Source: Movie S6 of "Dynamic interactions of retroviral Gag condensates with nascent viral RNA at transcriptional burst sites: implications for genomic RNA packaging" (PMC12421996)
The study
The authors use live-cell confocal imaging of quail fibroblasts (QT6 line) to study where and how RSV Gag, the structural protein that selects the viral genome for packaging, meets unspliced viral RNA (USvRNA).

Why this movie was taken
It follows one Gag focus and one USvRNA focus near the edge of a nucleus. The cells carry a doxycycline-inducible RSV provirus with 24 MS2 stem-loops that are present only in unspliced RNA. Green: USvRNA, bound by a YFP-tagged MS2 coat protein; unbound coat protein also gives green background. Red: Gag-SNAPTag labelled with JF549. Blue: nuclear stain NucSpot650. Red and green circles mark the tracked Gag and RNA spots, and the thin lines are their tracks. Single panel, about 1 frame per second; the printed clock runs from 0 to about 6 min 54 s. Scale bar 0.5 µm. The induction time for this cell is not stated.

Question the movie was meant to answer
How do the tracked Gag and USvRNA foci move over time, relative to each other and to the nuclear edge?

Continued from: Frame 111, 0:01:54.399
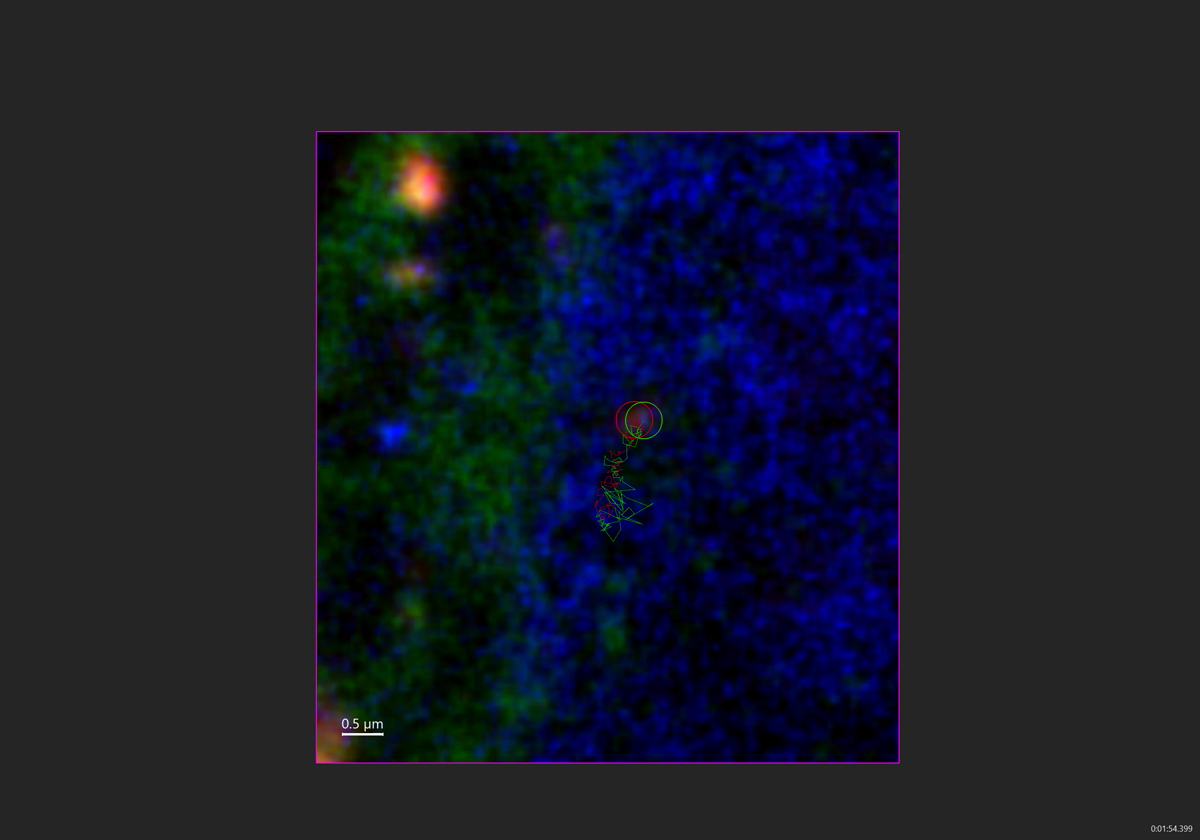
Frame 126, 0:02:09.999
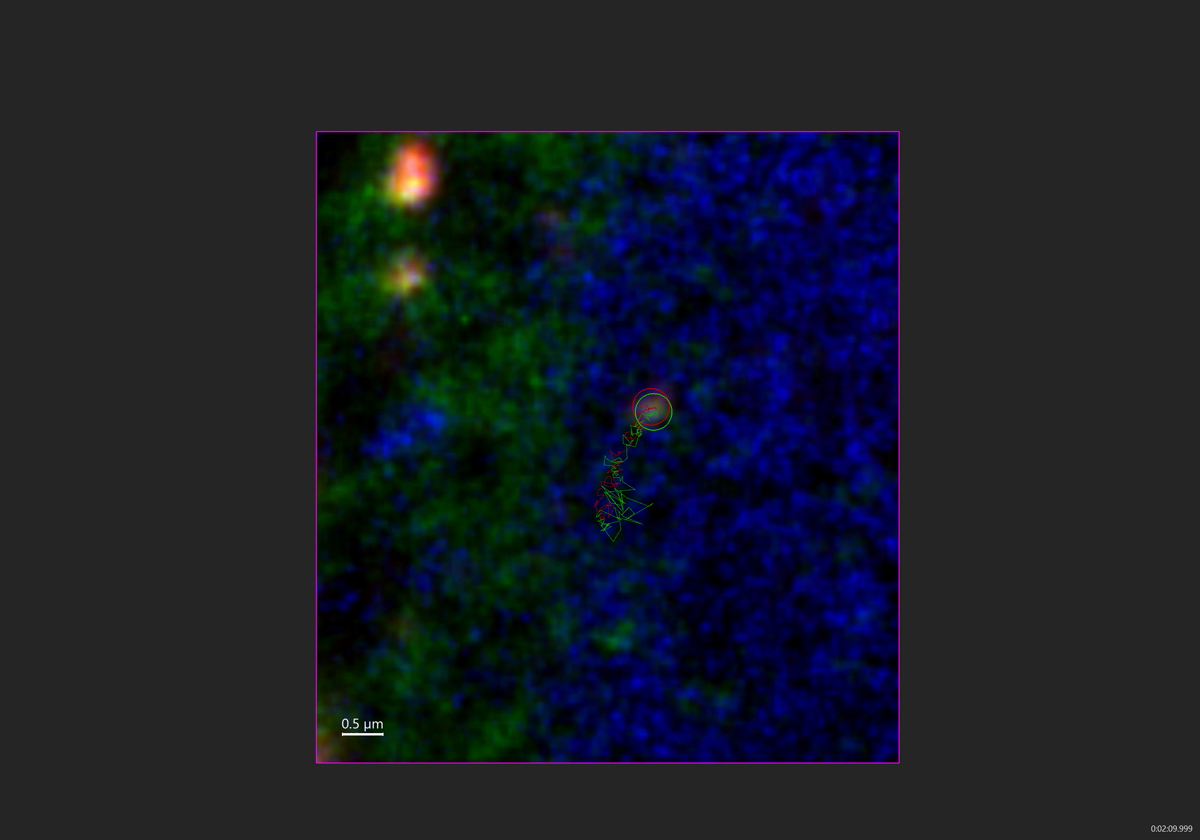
The Gag-USvRNA complex creeps a little further into the nucleus and then settles again, still paired. Gag ends about 0.25 µm and the RNA about 0.15 µm from where each began, and nearly all of this occurs in the first 5 s. Their centres stay within about 0.1 µm, and both signals soon stand out better from background. The earlier weak signals were therefore probably a matter of focus or noise, and the pairing now rests on firmer tracking.

My last note's reading of renewed confinement was too strong: slow drift between pauses fits better, as if the complex were weakly held or sat on slowly moving chromatin. Its distance from the neighbouring USvRNA focus grows again, to about 2.75 µm, so shared nuclear movement is not the main cause. The pair now lies roughly 1 µm inside the ragged NucSpot boundary, so "nuclear margin" describes it less well, and there is no sign of export.

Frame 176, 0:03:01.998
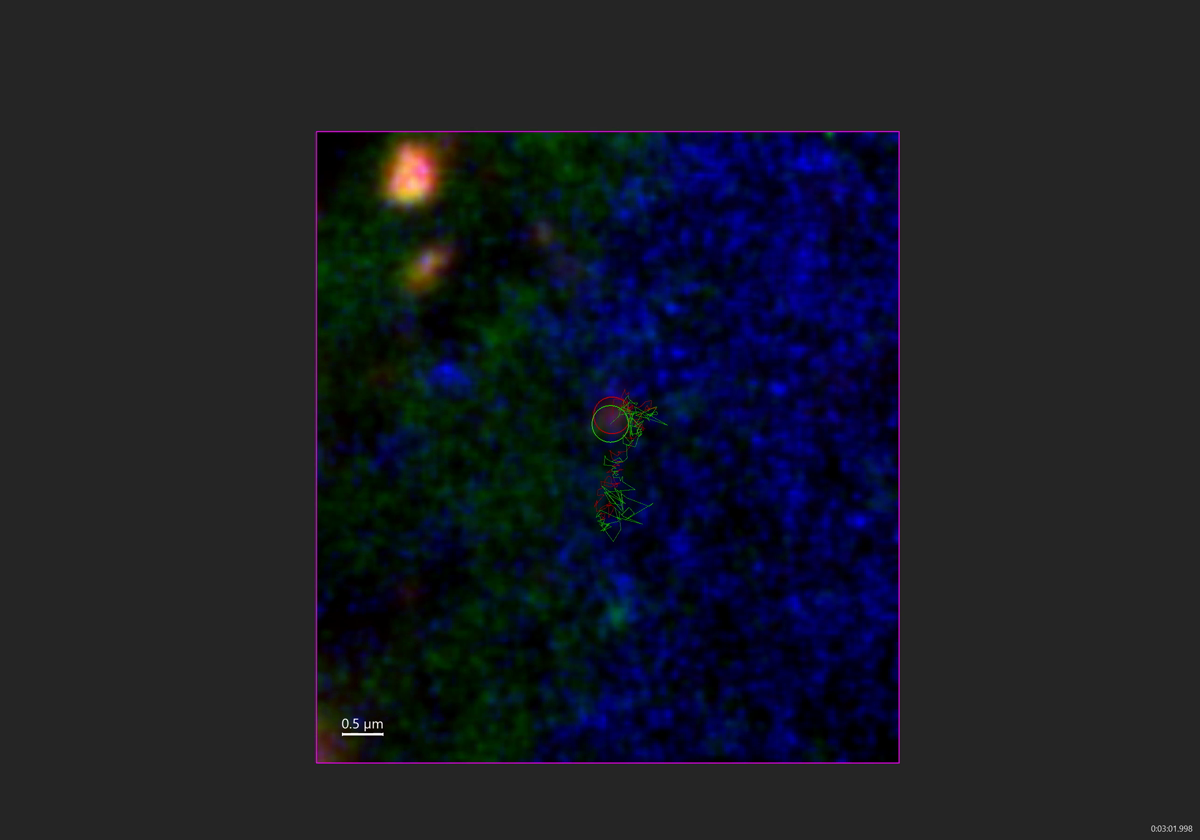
The Gag-USvRNA complex reverses course and wanders back toward the cytoplasmic side, so the earlier inward creep now looks like slow random movement rather than directed travel into the nucleus. Gag shifts about 0.25 µm outward by 2:20, jitters for roughly half a minute, and ends about 0.5 µm from where it began. It lies close to the ragged NucSpot boundary again, over 1 µm along the margin from its starting site, but neither focus clearly leaves the nucleus.

For most of this time the centres stay about 0.1 µm apart. The RNA track jumps about 0.5 µm inward for a single frame at 2:16, and parts by about 0.3 µm at 2:27 and 2:31, each time returning within a frame or two. It has no position at 2:28 and 2:35. The coat-protein signal is dim at both positions in these frames, so the brief gaps are weak evidence of release. The neighbouring USvRNA focus moves about 0.25 µm along the margin while the pair moves mainly across it, which argues against simple shared nuclear movement. In other cells, tagged chromatin loci move slowly and stay confined, so the complex is probably still held by chromatin or hindered by its surroundings.

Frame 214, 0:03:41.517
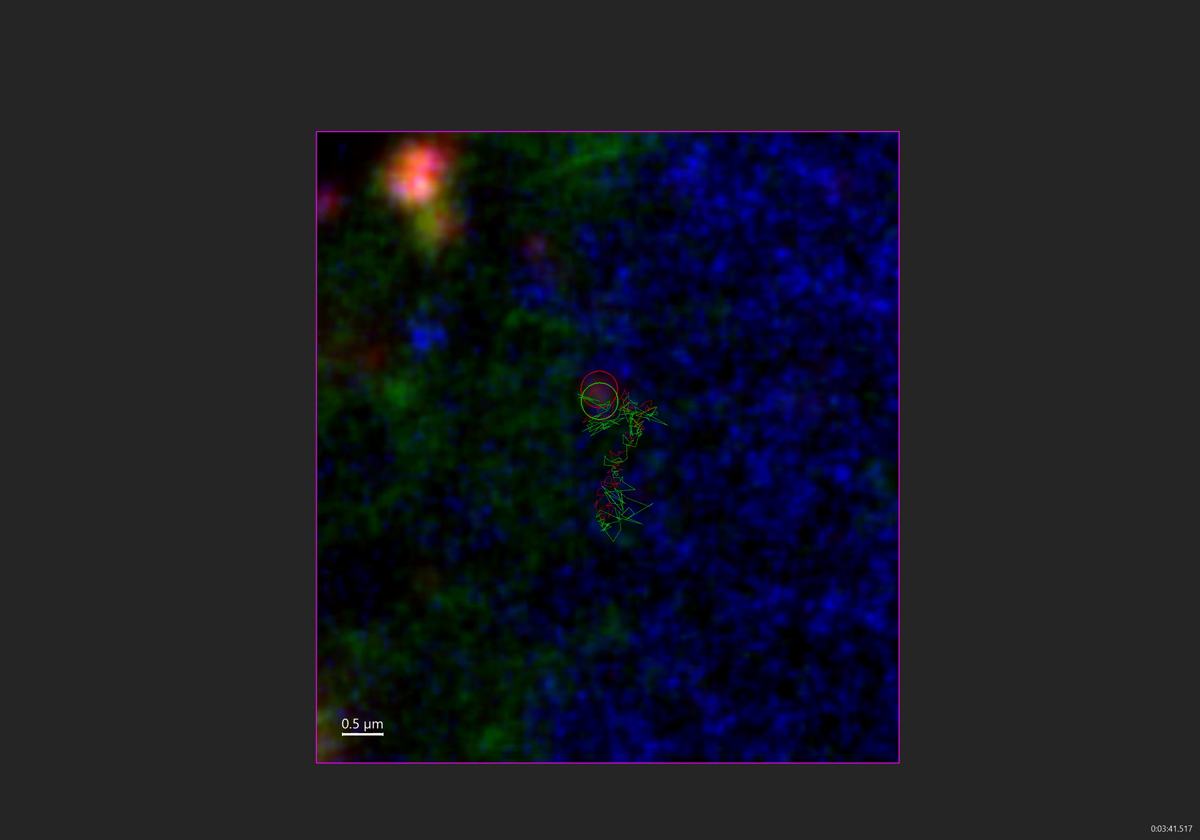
The Gag-USvRNA complex is now moving at the ragged outer fringe of the NucSpot-stained zone. Gag drifts outward by about 0.35 µm to 3:14; the RNA trails toward the nuclear interior for one frame near 3:08, opening a gap of about 0.35 µm, and rejoins it within two seconds. The pair then swings back inward by about 0.4 µm between 3:14 and 3:20 and out again by 3:25, the RNA staying within about 0.2 µm of Gag apart from one undetected frame near 3:15. This quick shared swing is stronger evidence for one complex than the brief gap is against it.

From 3:22 the two again share a path, about 0.3 µm along the margin in 20 s, with centres 0.1-0.15 µm apart. Such slow, turning motion still needs no motor; loose hold by peripheral chromatin or the envelope is plausible. Coat protein at cytoplasmic strength now borders Gag's outer side, and the NucSpot margin has itself begun to draw back. Lying at this edge is compatible with waiting near a pore, but neither focus clearly enters the cytoplasm.

In the cytoplasm, the smaller Gag-USvRNA cluster nears the larger one, separates and nears it again, so contact has not yet become a stable merger.

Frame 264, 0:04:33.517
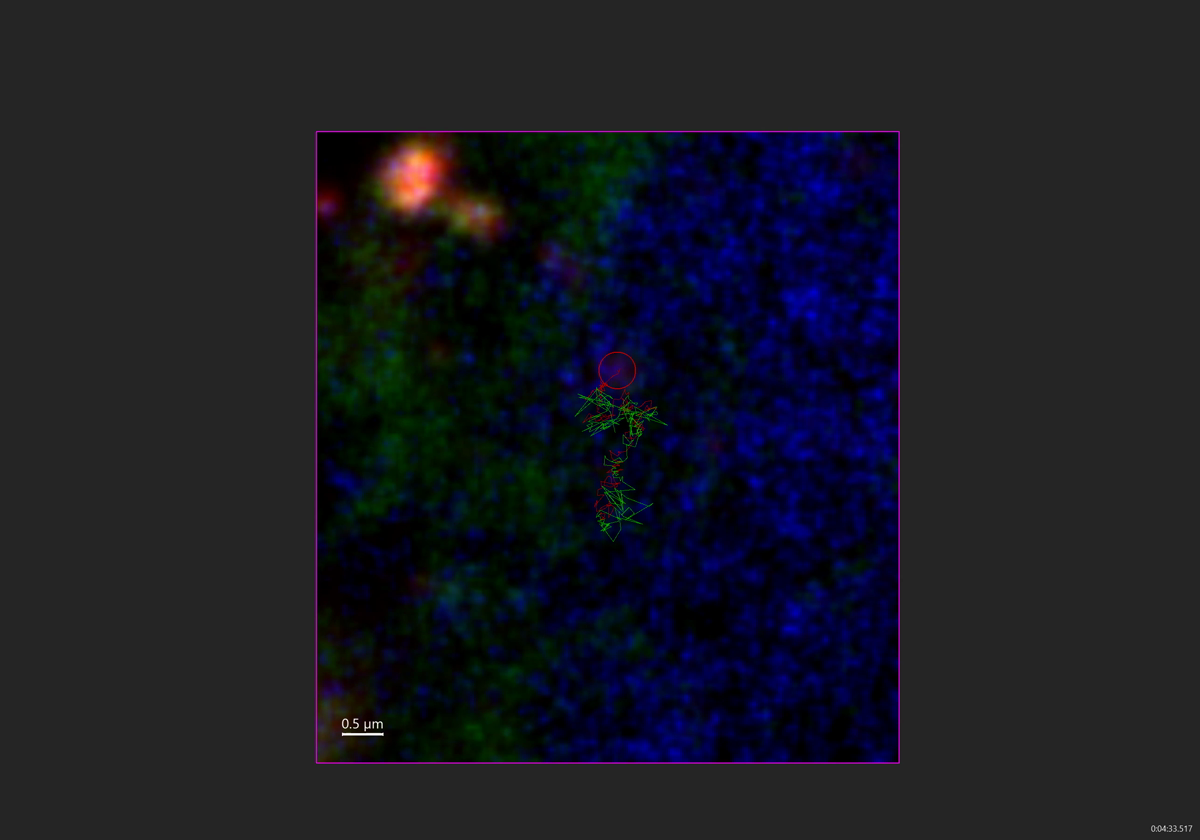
The tracked Gag remains at the nuclear margin and its USvRNA partner is no longer followed by the tracker, although RNA probably stays with it. The two are nearly superimposed at about 3:50 and within 0.2 µm at 3:59. In the last two tracked frames, at 4:00 and 4:01, the RNA position jumps 0.35 and then 0.6 µm from Gag, and the track ends. At the last of these positions the MS2 coat-protein signal is at background, while some signal remains at Gag, so the jump looks like a tracking failure rather than departure. Gag hardly moves until about 4:26, then shifts roughly 0.2 µm along the margin and slightly inward.

No RNA focus is seen moving away, so release or export is not shown. The diffuse coat-protein signal has fallen to about a third of its starting level and the neighbouring nuclear USvRNA focus has nearly faded out, so bleaching and defocus of an already faint RNA are likelier. A weak coat-protein signal still averages above background at Gag over this interval.

The NucSpot margin draws back by about 0.4 µm beside Gag, opening a weakly stained bay. A change in nuclear shape or in focal plane could do this.

In the cytoplasm, the smaller cluster keeps both signals while swinging around the larger one toward the nucleus and slightly away, so they still have not merged.

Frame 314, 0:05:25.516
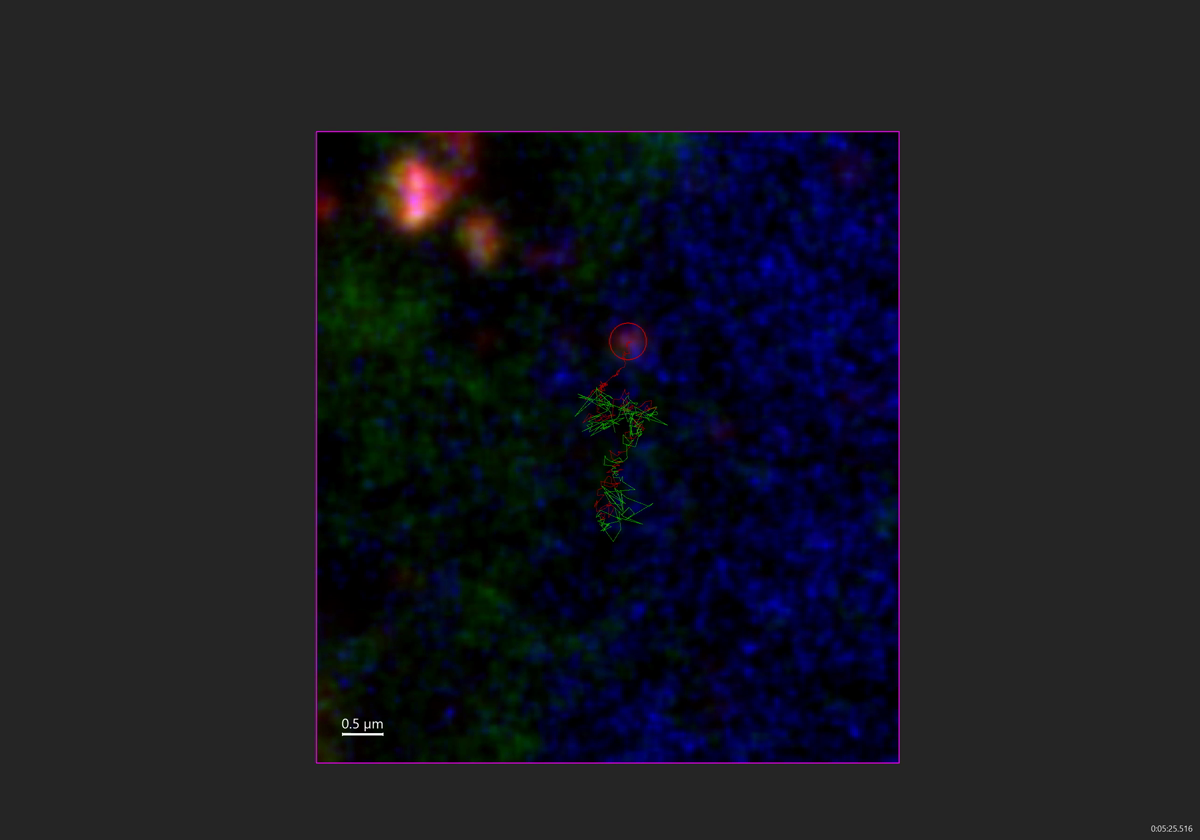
The Gag focus creeps further along the nuclear margin, and USvRNA probably still travels with it although no RNA track is drawn. Gag moves about 0.35 µm, nearly all between roughly 4:43 and 5:08, then almost stops, now about 2 µm from its starting site. The cytoplasmic clusters shift the opposite way, so stage drift cannot explain this, though nuclear rotation could contribute. Gag still lies at the fringe of the NucSpot-stained zone and shows no export.

Coat-protein signal at Gag is weakest near 4:35-4:55, then about doubles by 5:00-5:25 as Gag itself stands out better. Averaged over the interval it is more than twice its surroundings, whereas a cytoplasmic Gag focus of similar brightness shows none, so leakage from the Gag label does not explain it. RNA below the tracking threshold is the likelier reading, which removes the support for my hint that something other than RNA must hold Gag. The dip leaves room for brief release and rebinding, but poorer focus would do the same.

In the cytoplasm, the smaller cluster retains both Gag and USvRNA and stays distinct from the larger one. By about 5:20 Gag-rich material with little RNA appears against the larger cluster.

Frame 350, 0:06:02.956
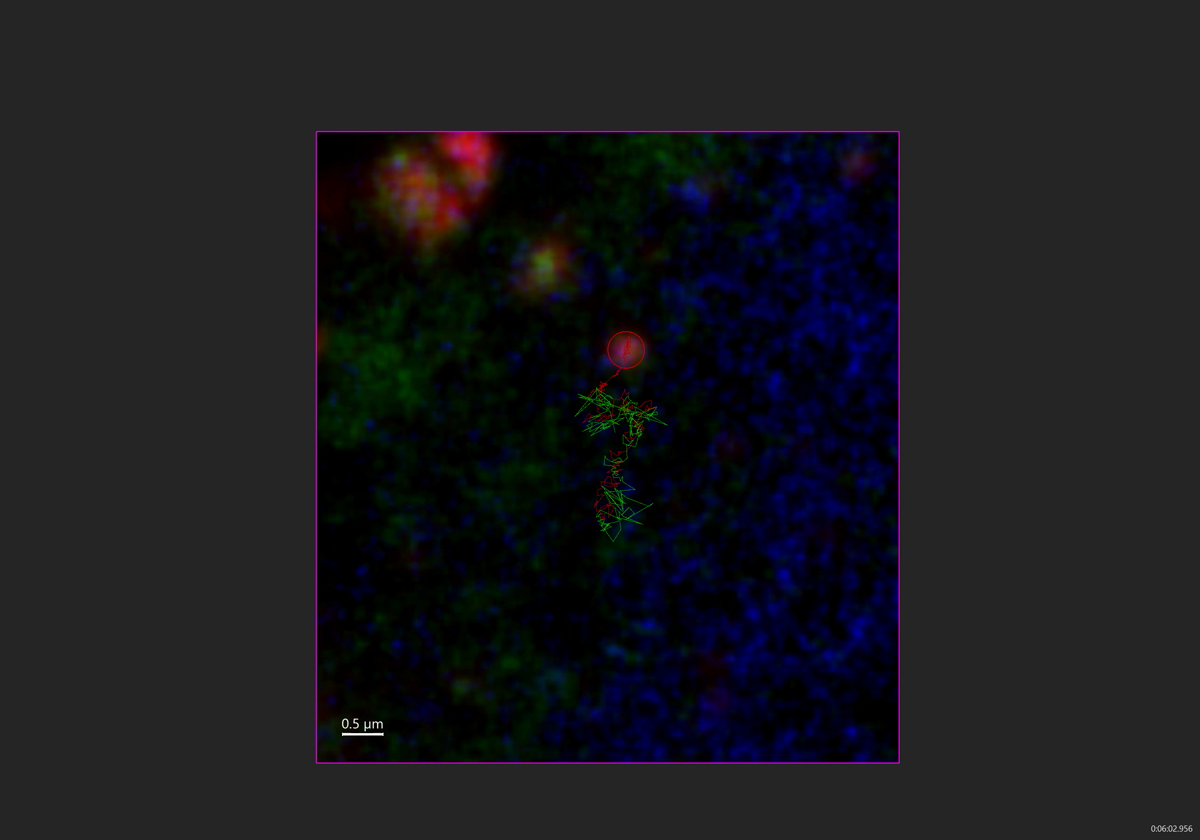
The Gag focus is nearly stationary, ending only about 0.1 µm from where it was, and it visibly carries USvRNA even though no RNA track is drawn. A distinct MS2 coat-protein focus sits on Gag through this interval, several times brighter than its surroundings and strongest from about 5:54. Both signals rise together while the larger cytoplasmic cluster dims, so a focus change brings Gag and its RNA into better view; recruitment of more molecules is not needed. Gag and RNA have therefore not permanently separated, although I cannot tell whether this is the same RNA that was tracked earlier.

The densest NucSpot staining now lies further from Gag, leaving it in a weakly stained gap. Since Gag barely moved, this is not evidence of export; focus or a change in nuclear shape could shift the apparent edge. I can no longer say with confidence that Gag is inside the nucleus.

The smaller Gag-USvRNA cluster moves about 1.1 µm toward the nucleus within roughly 6 s, from 5:26 to 5:32, reaching about 1 µm from Gag, then lingers and drifts back to about 1.4 µm. Diffusion or brief transport could produce this. It keeps both signals and has not merged with Gag. Beside the larger cluster, the Gag-rich, RNA-poor material keeps brightening.

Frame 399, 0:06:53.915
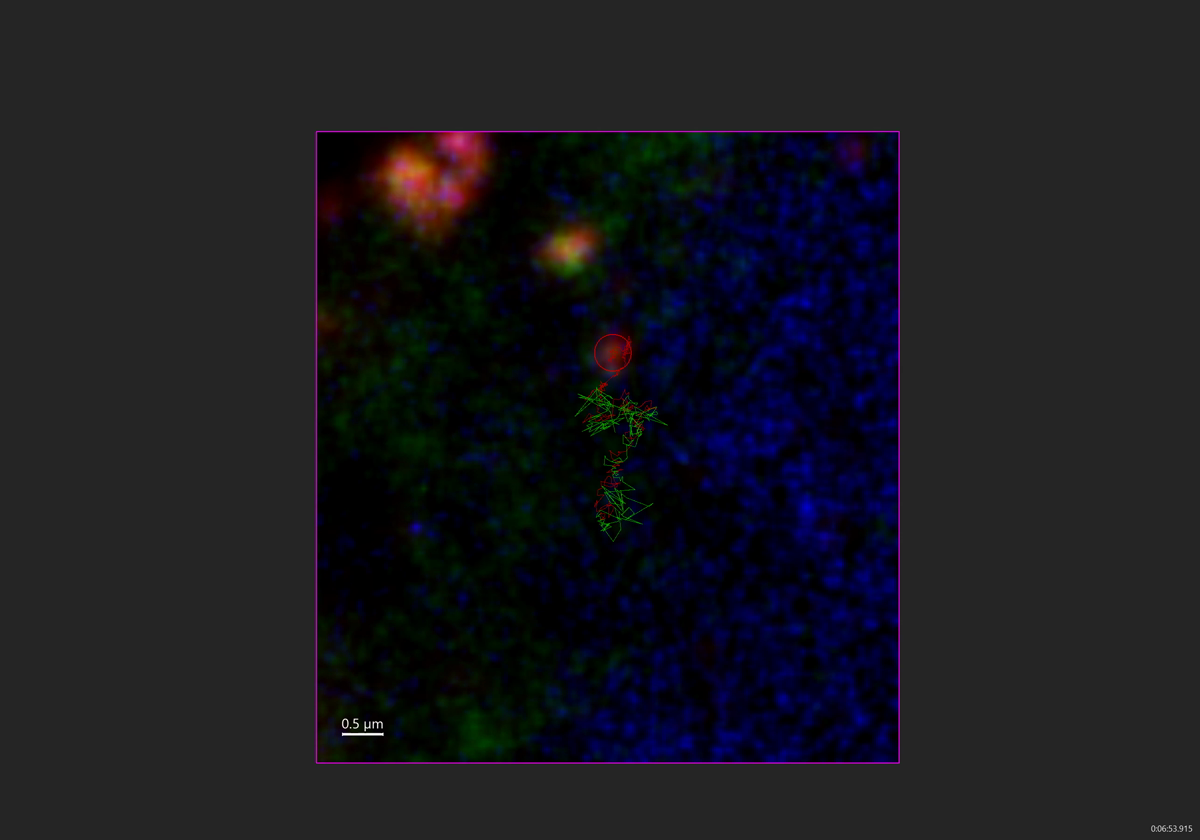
The tracked Gag focus moves little to the end, and USvRNA remains with it. Gag shifts about 0.25 µm toward the cytoplasmic side by 6:24, then turns back and ends about 0.15 µm from where it was. Its signal is brightest near 6:11 and weaker at the end, and the MS2 coat-protein focus on it weakens at the end too, probably from focus or noise. Averaged over the interval, coat-protein signal at Gag is four to five times its surroundings, so the missing RNA track reflects a detection limit and not loss of the RNA.

The NucSpot staining immediately around Gag has fallen to a small fraction of the nuclear level, with coat protein present as in the neighbouring cytoplasm. Gag's surroundings now look more cytoplasmic than nuclear, but Gag did not cross to reach them; the stained edge drew away. A shift in focal plane or nuclear shape could explain this, so its side of the envelope stays unresolved.

The smaller Gag-USvRNA cluster wanders toward the nucleus by about 6:45, then swings back about 0.3 µm. It stays roughly 1.3-1.6 µm from Gag and merges with neither Gag nor the larger cluster.

Over the movie, Gag moved about 2 µm along the nuclear margin. Co-movement with USvRNA in the first four minutes and RNA signal still on Gag at the end favour one lasting complex, weakly held by chromatin or the envelope; neither export nor RNA release was shown.

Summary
The provirus supplies unspliced RNA that serves as both Gag message and viral genome. From other work, Gag shuttles through the nucleus, where it could select that RNA before assembly (PMC7157774). Here, a faint Gag focus and a faint USvRNA focus began about 0.1 µm apart at the nuclear margin and stayed paired for about 15 s. From 17 to 57 s the RNA track repeatedly parted from Gag, credibly by 0.3-0.4 µm; a wider gap of 0.6 µm at 38 s had no RNA signal to support it. From about 60 s the two stayed close, and at 85-100 s they moved roughly half a micrometre together. They crept inward until 2:10, wandered back toward the cytoplasmic side by 3:02, swung in and out together at 3:14-3:25, then shared a path along the margin to 3:42. The RNA track ended at 4:01, when the coat-protein signal had bleached to about a third, yet RNA signal stayed on Gag, weakest near 4:35-4:55 and distinct from about 5:25 to nearly the end. Gag ended about 2 µm from its start. Slow diffusion while weakly held by chromatin or the envelope probably explains this motion.

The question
The movie answers most of it. Gag and USvRNA shared a path for much of the first four minutes, most convincingly at 85-100 s and 3:14-3:42, and RNA signal was still on Gag at the end, which favours one lasting complex. The separations at 17-57 s suggest loose association or binding and release, but mislinked dim spots explain some of them. Gag moved mainly along the nuclear edge, with small inward and outward excursions. From about 3:00 the NucSpot edge drew back past Gag, by more than 1.5 µm in all, while Gag crossed no comparable distance. Its final side of the envelope is therefore unresolved, and export of the pair is not shown. The end of the RNA track does not mean release; bleaching and a detection limit account for it.

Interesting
1. A brighter USvRNA focus near the margin showed no clear Gag and stayed within about half a micrometre for over three minutes. It faded steadily, together with the diffuse coat protein, until it was indistinct by 4:33, so its fading need not mean RNA loss. It could be a proviral transcription site or retained RNA; confidence is low. Label the proviral DNA and block transcription.

2. The Gag focus moved in slow bouts separated by pauses, with RNA on it for most of the movie. Its mean squared displacement grew in proportion to time up to about 20 s, at roughly 0.0007 µm²/s. Slow diffusion could therefore produce bouts and pauses without any change in attachment, and nuclear rotation could contribute. Track it in 3D with lamina, pore and chromatin-locus markers, and compare Gag mutants lacking RNA binding.

3. A small cytoplasmic Gag-USvRNA cluster swung around a larger one from about 3:40, moved 1.1 µm toward the nucleus in 6 s near 5:30, and merged with neither it nor the tracked Gag. It may be a separate assembly intermediate, perhaps briefly transported. By 5:20 Gag-rich material with little RNA had appeared beside the larger cluster, so cytoplasmic Gag assemblies differ in RNA content. I am confident the later small cluster carries both signals, but its identity from the start is uncertain. Depolymerise microtubules or actin, and image volumes to test transport and contact.

